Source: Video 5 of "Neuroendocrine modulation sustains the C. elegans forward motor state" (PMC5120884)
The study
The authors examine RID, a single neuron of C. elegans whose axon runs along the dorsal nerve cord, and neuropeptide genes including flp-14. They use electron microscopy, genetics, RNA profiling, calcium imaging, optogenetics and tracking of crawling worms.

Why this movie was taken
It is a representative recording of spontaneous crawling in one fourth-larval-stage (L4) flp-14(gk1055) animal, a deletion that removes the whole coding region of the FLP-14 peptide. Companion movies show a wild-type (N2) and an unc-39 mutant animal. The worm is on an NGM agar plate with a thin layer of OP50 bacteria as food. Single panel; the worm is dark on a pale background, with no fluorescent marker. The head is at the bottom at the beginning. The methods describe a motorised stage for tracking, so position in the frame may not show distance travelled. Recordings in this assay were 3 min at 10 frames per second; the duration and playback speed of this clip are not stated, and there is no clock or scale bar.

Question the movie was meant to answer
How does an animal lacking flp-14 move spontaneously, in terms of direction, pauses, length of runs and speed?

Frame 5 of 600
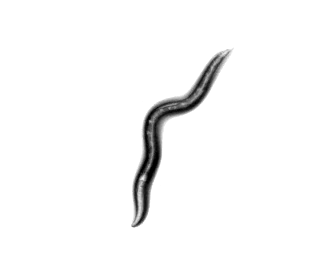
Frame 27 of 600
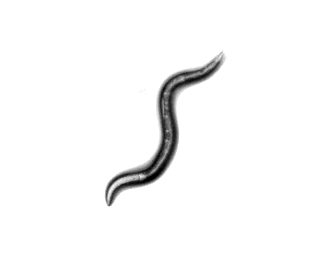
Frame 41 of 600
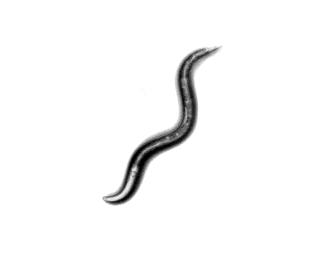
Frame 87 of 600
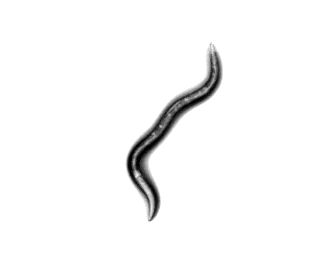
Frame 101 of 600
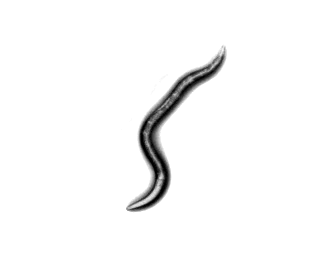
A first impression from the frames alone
Head rhythm stays fast while the trunk wave is slow, and only some head swings are passed on. The notes count about 33 head-tip flexion cycles against about 9 mid-trunk cycles. In the N2 clip both are about 22-23. If playback rates match, the mutant has more head flexions than N2 as well as fewer trunk waves, so this is not a uniform slowing. Other work describes SMD-driven head casts that are not propagated, so such casts are not new. What may be new is that losing FLP-14 shifts the balance between the two rhythms. Slow crawling alone could expose head casts in any genotype, and that is the main alternative.

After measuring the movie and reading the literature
Slow mutant worm keeps swinging its head
In one slow-crawling worm lacking one neuropeptide, the head swings about twice as often as the mid-body bends, but not clearly more than in the one normal worm filmed, and slow crawling is the likeliest, though untested, reason.

The decisive test, slow wild-type bouts matched for speed, cannot be run: the wild-type clip never slows to the mutant's wave speed. Each genotype has one animal. What follows separates what is seen from what is inferred.

A crawling worm normally starts each bend at the head and passes it to the tail. The wild-type clip does this: 22.5 cycles along the whole body. The flp-14 clip does not. Its head makes 16-22.5 cycles at moderate thresholds and its mid-trunk 7.5-10.5. Only 9 of 25 zero-curvature lines starting at the head reach mid-body, against 44 of 46 in wild type. At frames 436-480 the nose swings repeatedly while the trunk bend barely advances. The dissociation is real in this animal.

The stronger claim, more head flexions than wild type, is not supported. The reader's 33 appears only at a 10 degree threshold. At 20 degrees the mutant makes 20-22 and wild type 22.5, and at 30 degrees the mutant makes fewer. The largest head movement has slowed with the neck; smaller, faster casts ride on it.

Is the missing peptide the cause? A slow unc-39 bout has 6.5 head and 3.5 trunk cycles, and a flp-14 bout of similar speed has 5.5 and 3.5. Within flp-14 the head-to-trunk ratio falls from 2.75 to 1.33 as the wave speeds up. A forward Chrimson clip has a ratio near 1. These fit slow crawling alone. Other results do not. A second unc-39 bout has 1.5 head to 1.0 trunk cycles, while slower flp-14 bouts reach 4.0 to 1.0 and 9.0 to 2.5. Fast head movement correlates only weakly with speed (-0.12). And unc-39 worms lack RID, so they are not an independent control.

In the passages I read, the source paper does not analyse head casts. Its curvature maps show many flp-14 animals crawling fast with ordinary waves, so this looks like a slow animal. Figure 6 supplement 2 was not opened.

Kaplan and colleagues already describe the pattern: bends that stop before mid-body become commoner when the propagated wave slows, including during dwelling on food. What remains new is only that one slow flp-14 animal does it. I put slow crawling at about 75% and a FLP-14 effect beyond speed at about 12%. Verdict: real dissociation, no established head excess, known kind of behaviour, low interest.

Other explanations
1. FLP-14 loss shifts the head/trunk balance independently of speed (about 12%). For: fast head band 1.30-1.49 in flp-14 bins below 1.0, against 0.95-1.17 in unc-39; unc-39 bout 40-140 casts little. Against: one animal each; unc-39 frames were every second one, interpolated, which lowers fast motion; the ratio matches in the longest bouts.
2. RID loss, shared by unc-39 and flp-14, releases casts beyond slowing (about 8%). For: both slow mutants show it. Against: nothing here separates it from slowness.
3. Nose-tracking noise makes the dissociation (about 2%). It may inflate the 10 degree count, but casts persist at 20-30 degrees and by eye.
4. Other, including unhealthy or pre-moult animal (about 3%); untested.
Unequal playback rates cannot change a ratio within one clip but would undo absolute comparison with N2; clip rates are not stated.

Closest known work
Nearest: PMC7014571 (Kaplan 2020, opened). Same: bends that end before mid-body, faster than propagated bends, commoner when the propagated bend slows, including dwelling on food. Differs: no flp-14 passage found. Left as new: only that one slow flp-14 animal does it.
PMC5780042 (Fouad 2018, opened): head and tail at two frequencies, but usually a faster tail, after perturbation.
PMC13732711 (FLP-14 receptors, opened): flp-14 mutants are hyperaroused by oxygen; no head-cast result in passages read.
PMC5120884 (source, opened). PMC8626090 and PMC4854516 (abstracts only): head and body circuits linked by NLP-12; RME and head-bend amplitude.

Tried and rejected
Single low threshold count: the flp-14 head count runs from 35.5 to 16 across prominences 1 to 6 while N2 is stable above 2. U-shaped contour detection returned none in any movie, visible casts included, so it was not used. unc-39 frames after 660 dropped: self-contact and a head/tail swap. Narrow speed bins: unc-39 gave 9.00 to 0.33, unreliable. Phase nesting: fast envelope 1.41-2.12 over neck phase, too few cycles. Speed-matching to N2: no overlap.

